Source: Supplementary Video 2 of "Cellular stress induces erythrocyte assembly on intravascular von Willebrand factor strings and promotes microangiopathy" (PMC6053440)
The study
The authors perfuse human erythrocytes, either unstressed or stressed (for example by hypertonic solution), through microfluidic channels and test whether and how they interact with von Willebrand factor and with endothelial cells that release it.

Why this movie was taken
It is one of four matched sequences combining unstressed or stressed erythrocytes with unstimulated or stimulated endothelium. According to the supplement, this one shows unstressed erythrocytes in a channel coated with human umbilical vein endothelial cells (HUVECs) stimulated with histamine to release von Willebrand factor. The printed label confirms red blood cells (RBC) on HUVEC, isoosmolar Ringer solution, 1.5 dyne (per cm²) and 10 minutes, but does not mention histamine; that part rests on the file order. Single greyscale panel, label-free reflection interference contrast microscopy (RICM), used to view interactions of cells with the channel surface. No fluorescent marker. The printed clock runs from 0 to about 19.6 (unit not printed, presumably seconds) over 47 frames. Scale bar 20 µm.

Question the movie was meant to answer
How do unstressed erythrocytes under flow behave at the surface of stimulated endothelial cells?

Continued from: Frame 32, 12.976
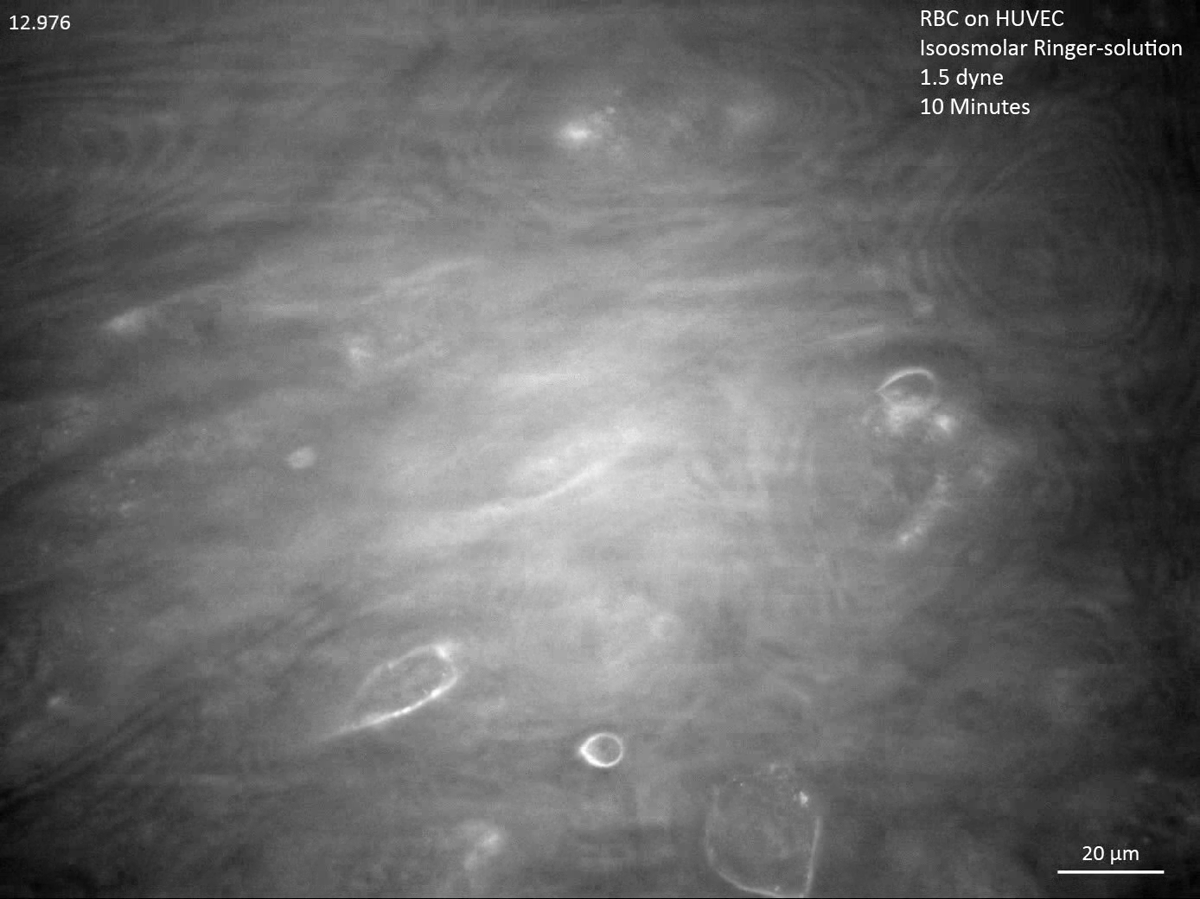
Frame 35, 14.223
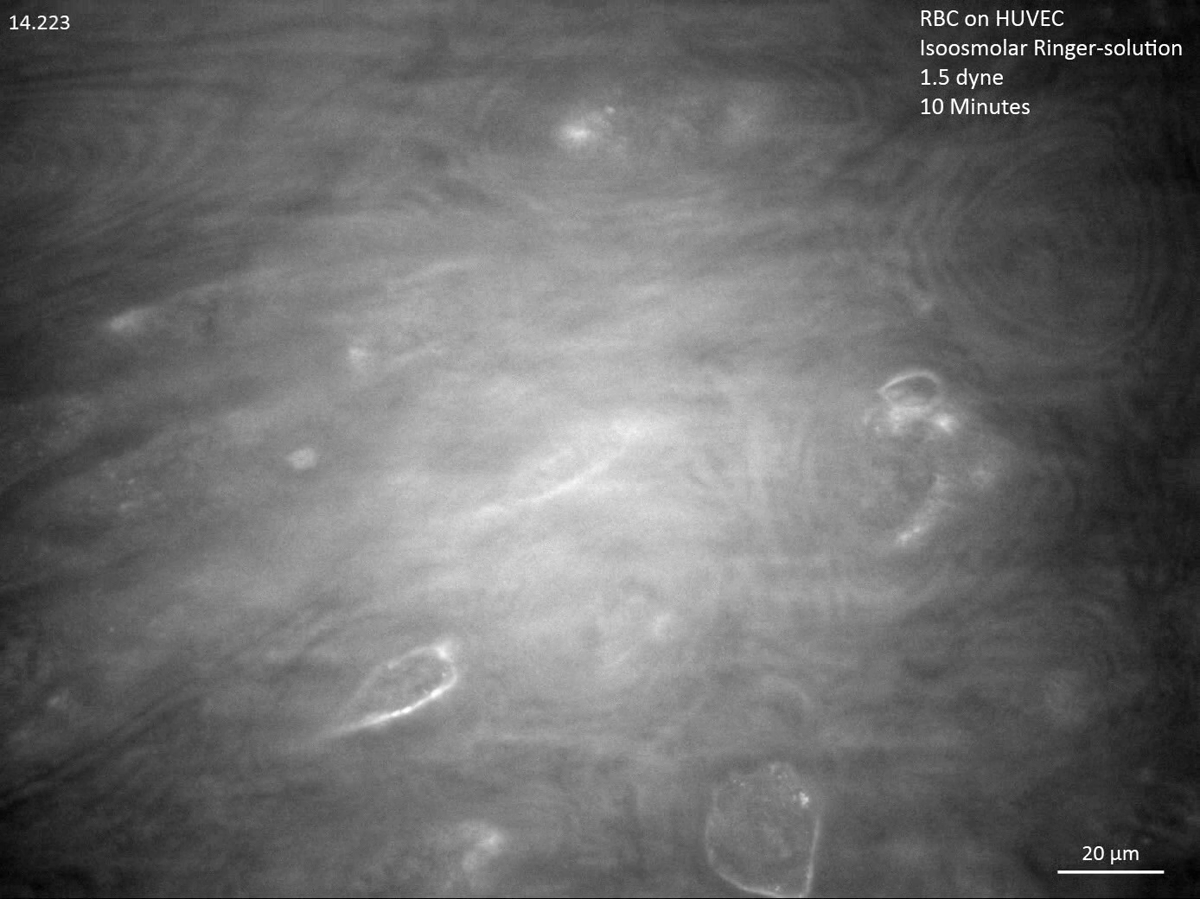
The second erythrocyte has apparently let go of the endothelium. Its closed outline is still complete and in place at clock 13.820, then absent at 14.223, so it was held for at least 2.1 s. Shortly before, the whole cell had slipped only about 0.5 µm, its narrow and round ends moving together so that its length did not change. As with the first candidate, the outline stayed closed until the end. Such an abrupt loss fits a small contact whose few bonds fail together under drag, but intermediate steps could be missed between samples. The nearby endothelial outlines remain sharp, making loss of focus or masking unlikely.

The arc-edged body stays at its site with its pointed end toward the same side and its length unchanged. Whatever holds it is therefore far more durable than the other contacts, or it is part of the endothelium.

Other cells keep streaming over an unretracted monolayer. The captures seen to begin here were all reversible within seconds, and none identifies von Willebrand factor as the tether.

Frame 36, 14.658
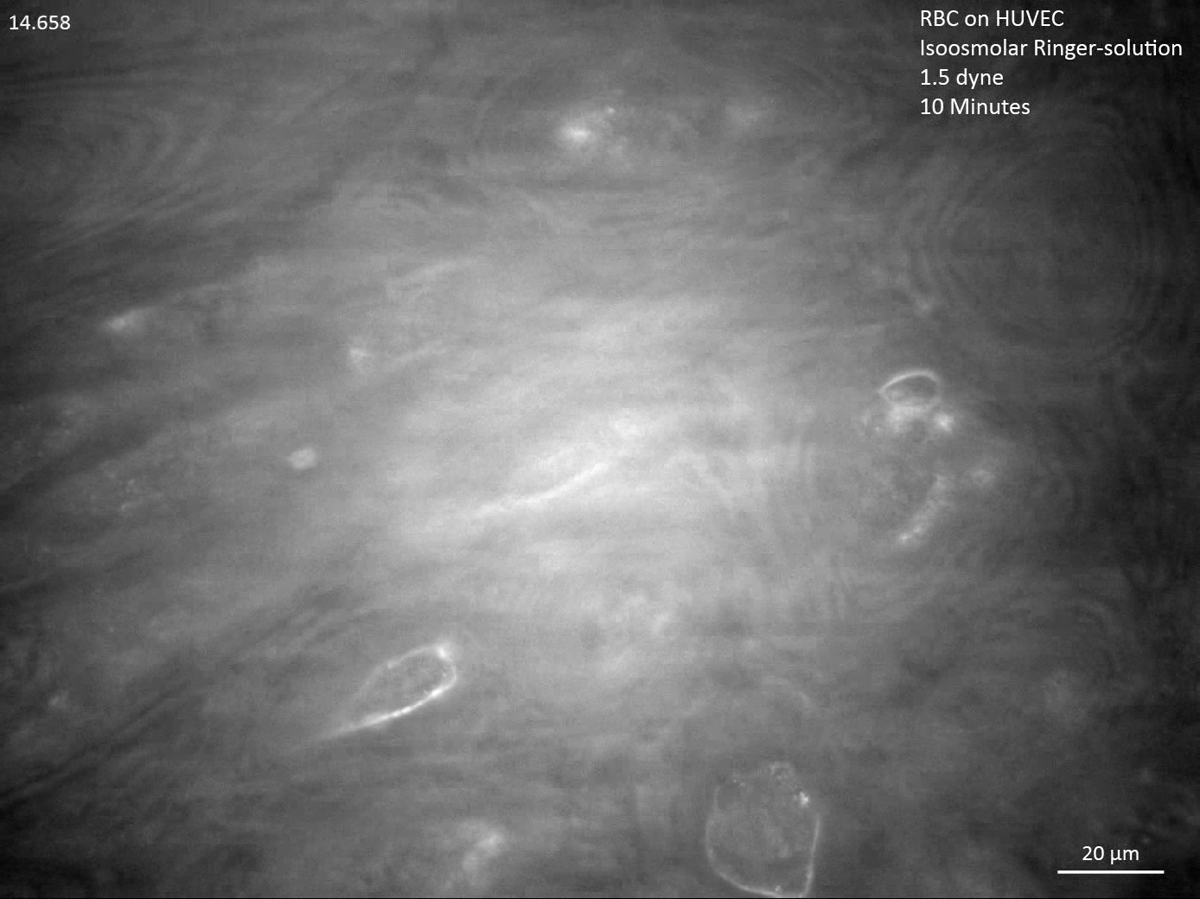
The endothelium holds no newly captured erythrocyte, and the second one has not reappeared at its former site between the tapered loop and the large rounded outline. Two successive samples without it make true release more likely than brief masking by passing cells. Nothing resembling its outline remains nearby, as expected if the cell rejoined the stream once its bonds failed. A faint arc just above the large rounded outline at clock 14.223 is hardly visible now, so it gives no evidence of another lasting attachment.

The arc-edged body keeps its place, closed outline and pointed end, with no lengthening. Whether it is a held erythrocyte remains open.

Other erythrocytes keep streaming past. The central endothelial ridge looks sharper without moving, which fits a change in the cells above it and not contraction of the monolayer.

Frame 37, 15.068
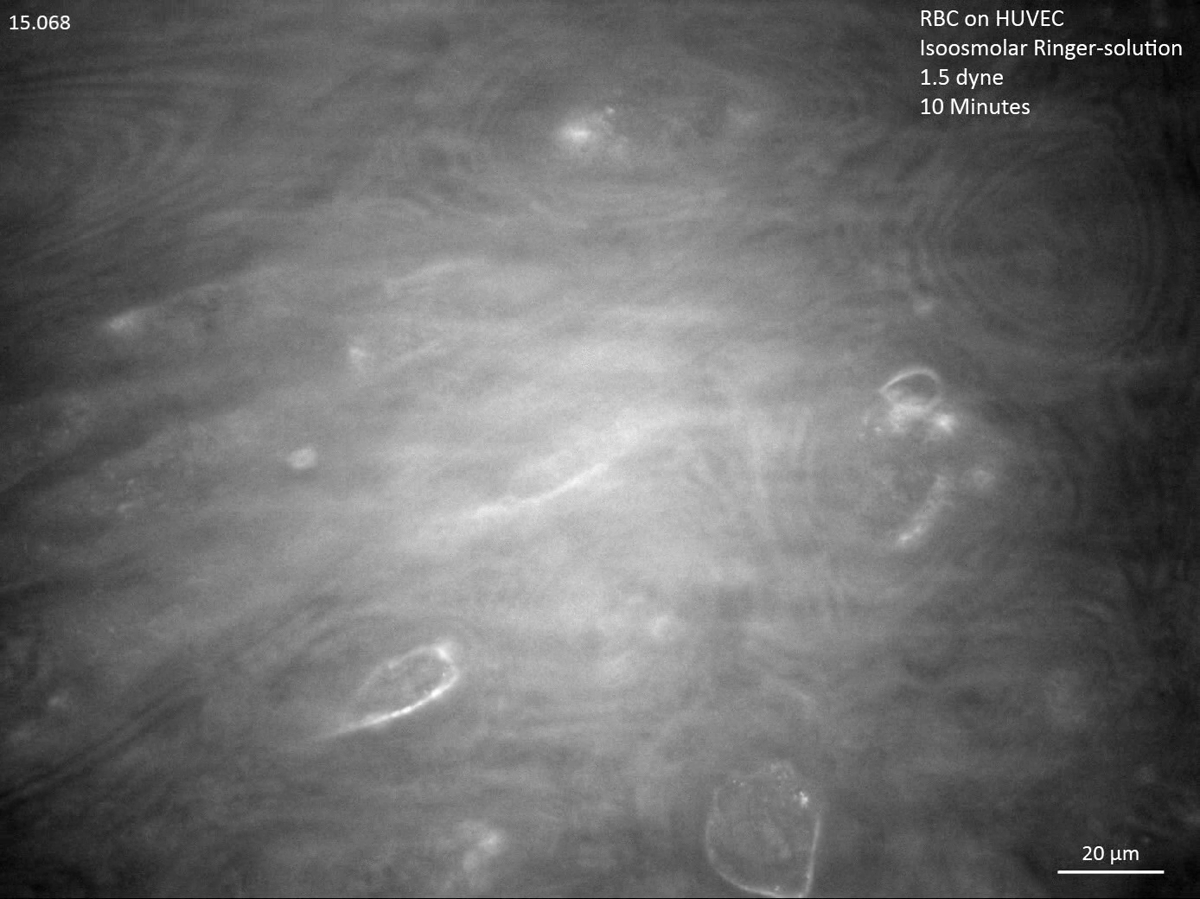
The endothelium gains no new erythrocyte over this 0.4 s, and other cells continue to stream past. The second candidate's site between the tapered loop and the large rounded outline is still empty in a third successive sample, which makes its release secure.

A faint curved line just above and to the right of the large rounded outline shows a little better than before, in the same place it has occupied since early in the movie. Its return without drift suits a fixed endothelial fold seen through changing traffic better than a cell being caught. It lies some 25 µm from where the first candidate was held, and nothing marks that cell's own site now, so the captured outline was not an endothelial fold showing through.

The central ridge reads as a longer, more continuous line, again without moving, so this is probably a cell margin less obscured by passing cells. The arc-edged body keeps its pointed end and position, leaving its identity unresolved.

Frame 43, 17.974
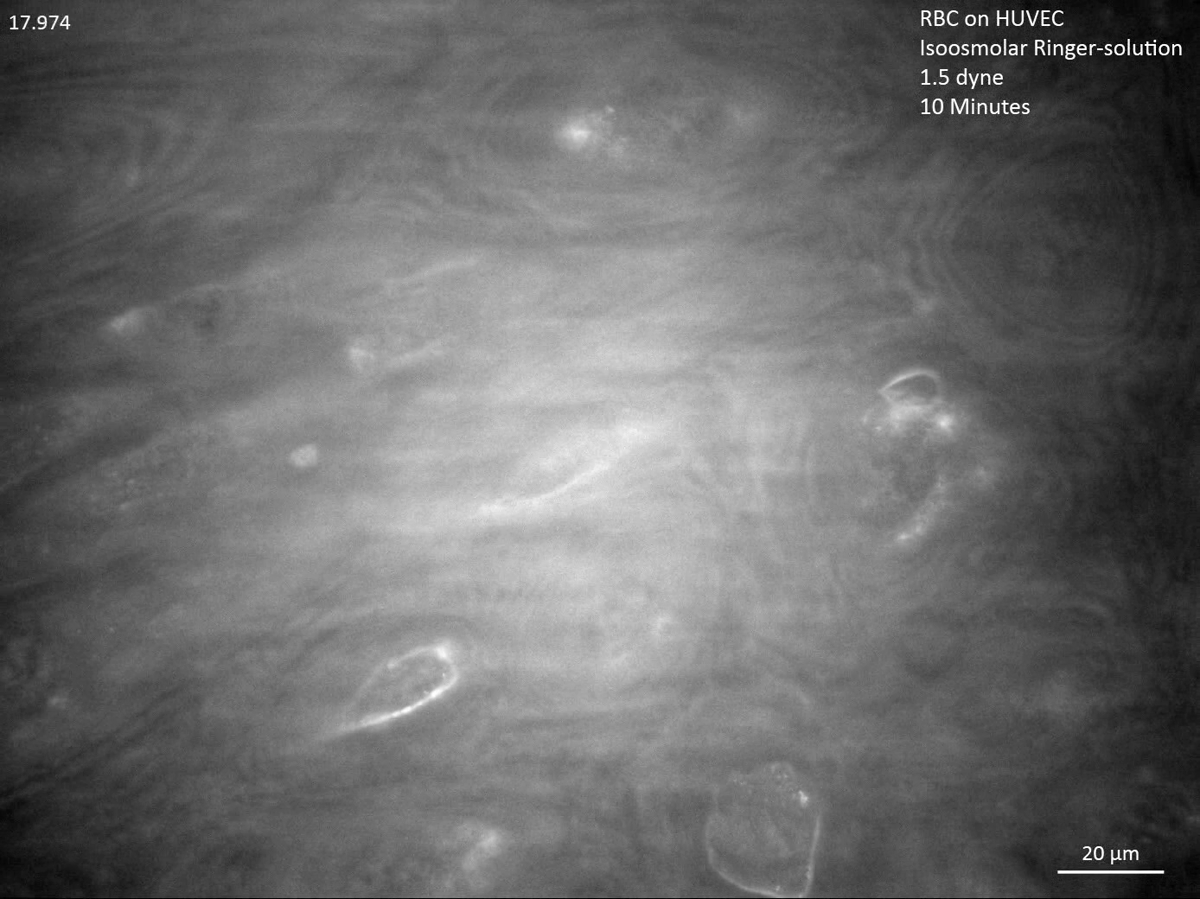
A small body has come into contact with the endothelium and is slowing, the first movement along the surface that can be followed here. It is just entering at the edge of the view, on the side the pointed ends face, at clock 15.917. It lies about 11 µm farther in at 16.710 and then advances in every sample, at about 16 µm per second at first and 8 by 17.974. A free cell near this wall should travel hundreds of micrometres per second, so it is probably forming and breaking bonds with the surface, each new bond adding drag. It is only about 3-4 µm across by 17.974, so it could be an erythrocyte's contact patch, a cell fragment or a contaminating platelet. It travels away from the side of the pointed ends, which supports that side being upstream.

Other erythrocytes pass without visible capture, and the second candidate's site stays empty. The spindle-shaped raised body of the central endothelial cell brightens at its upper-right end at 15.917 and is dim again by 16.710 with its outline unmoved, as an erythrocyte passing over it would produce. The compact spot has shifted about 0.5 µm since 15.068 while the endothelial outlines stayed fixed, so it is not rigidly part of them.

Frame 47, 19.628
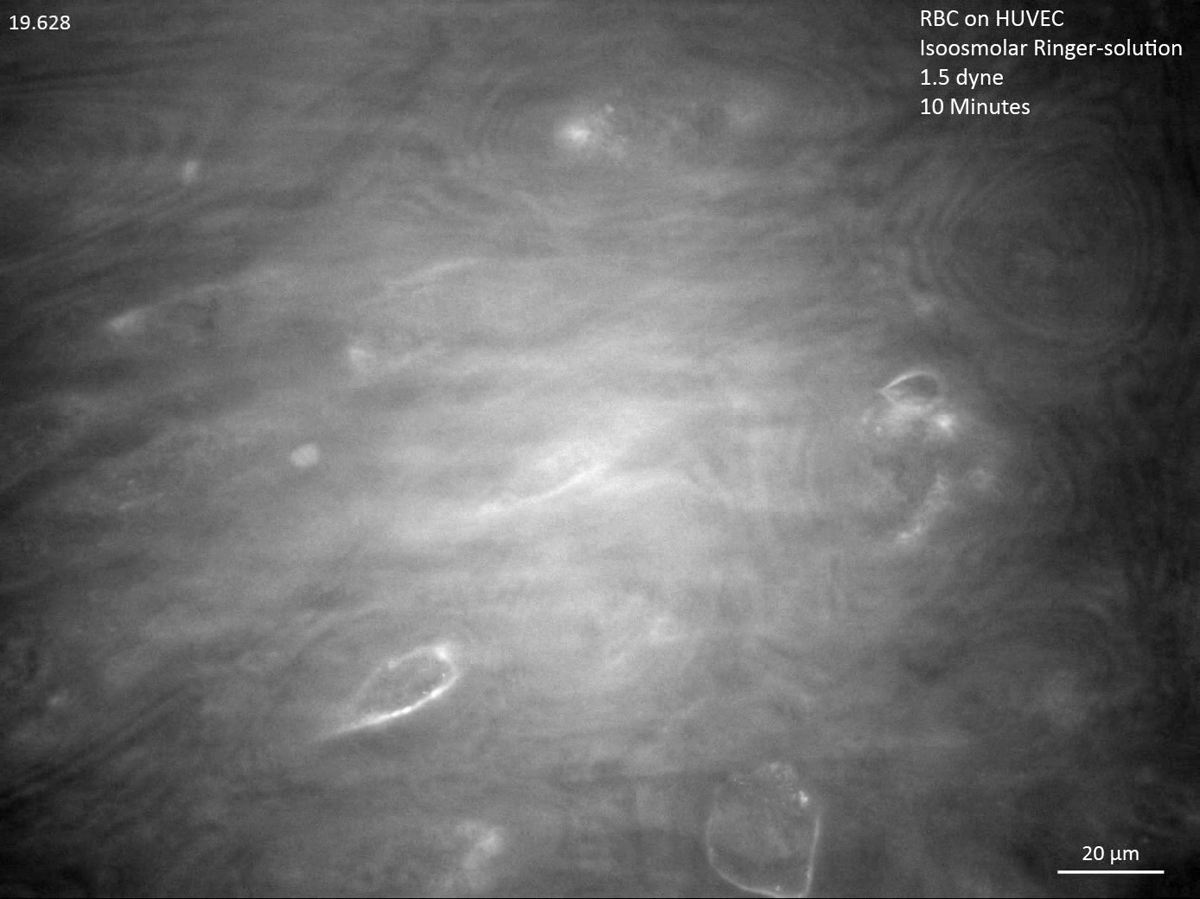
The small body keeps creeping over the endothelium. From clock 17.974 it advances in the same direction in every sample, covering about 11 µm in 1.65 s. Its speed no longer falls steadily but varies between about 5 and 8 µm per second, as expected when bonds that break behind it are replaced by others ahead. Its contrast roughly doubles as it goes, so it has probably settled closer to the surface or into better focus. It remains only 3-4 µm across and could be an erythrocyte touching by a small contact, a cell fragment or a contaminating platelet. In other work, platelets move along von Willebrand factor in this way, each brief bond slowing them (PMC5021522), but neither cell type nor ligand is identified here.

It moves away from the side of the pointed ends, as the first candidate's slip did, which supports that side being upstream. The arc-edged body and the endothelial margins stay in place, and no new closed erythrocyte outline appears. Stable capture therefore remains rare to the end, with the tether unidentified.

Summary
A monolayer of HUVECs lines the channel, and unstressed erythrocytes stream over it at 1.5 dyne per cm². Shear drags each cell along, and it stops only if surface bonds outweigh the drag. The file order makes this the histamine-stimulated layer, but the printed label does not: the matched unstressed sequence filed as video 1 prints 50 µM histamine, and this one prints none. This is probably unstimulated endothelium.

For most of the 19.6 (presumably seconds), erythrocytes passed as changing blurred bands and left nothing behind. One was probably held as a teardrop from about 7.135 to 10.478, sliding under 2 µm. At 10.883 it had lost its point and shifted about 4 µm, and it was gone by 11.316. A partial teardrop then showed at the edge of the view, about 45 µm farther along, faint at 11.316, clear at 11.726 and gone by 12.135. A second complete cell was held from 11.726 to 13.820, gone by 14.223. From 15.917 a small body entered and crept along the surface, slowing from about 16 to 5-8 µm per second. The arc-edged body stayed within about 0.5 µm of its site, and the compact spot shifted about 1.6 µm. The endothelial margins showed no retraction.

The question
Not answered for stimulated endothelium if the label is right. At this surface, unstressed erythrocytes mostly flowed past, and the captures seen from start to finish were reversible: at least 3.3 s, at least 2.1 s, and a briefer one at the edge of the view. The frame at 12.976 shows the second cell most clearly, and its absence from 14.223 onward shows release. No erythrocytes accumulated, although the arc-edged body could be one held since before the start. In other work, untreated erythrocytes did not adhere to HUVECs with or without histamine, whereas calcium-loaded ones bound their von Willebrand factor strings (PMC5332109).

The movie does not show whether von Willebrand factor held any cell. The histamine-labelled unstressed sequence also contains a few held teardrop cells, so one field of each cannot show an effect of stimulation. By contrast, the stressed sequence over histamine-treated endothelium shows dozens of cell outlines, several of them fixed throughout. Sampling about every 0.4 s also misses shorter pauses.

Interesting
1. Both captured erythrocytes, the cell at the edge of the view and the arc-edged body narrow toward the same side (08.788, 11.726, 12.976). The creeping body and the first cell's slip move away from that side. This fits small upstream anchors holding soft membranes. I am fairly sure of the direction, less of the anchor. Reversing the flow should flip the points; labelled von Willebrand factor, or its cleavage by ADAMTS13, would test the tether.

2. The compact spot, about 5 µm across, moved about 1.6 µm at under 0.1 µm per second while endothelial outlines stayed fixed. Its path was oblique, nearer the grain of the endothelial cells than straight downstream. It may be motile endothelial material, or an attached cell or fragment whose bonds slowly turn over. I am fairly sure of the shift, unsure of its cause. Stopping or reversing the flow, with membrane labels, would separate these.

3. The creeping body slowed after it entered, then held 5-8 µm per second, far below the estimated speed of a free cell. It could be a rolling platelet, a fragment or an erythrocyte touching by a small contact. The motion is secure, its identity is not. CD41 and glycophorin A labels would identify it, and blocking the von Willebrand A1 domain would test the bonds.

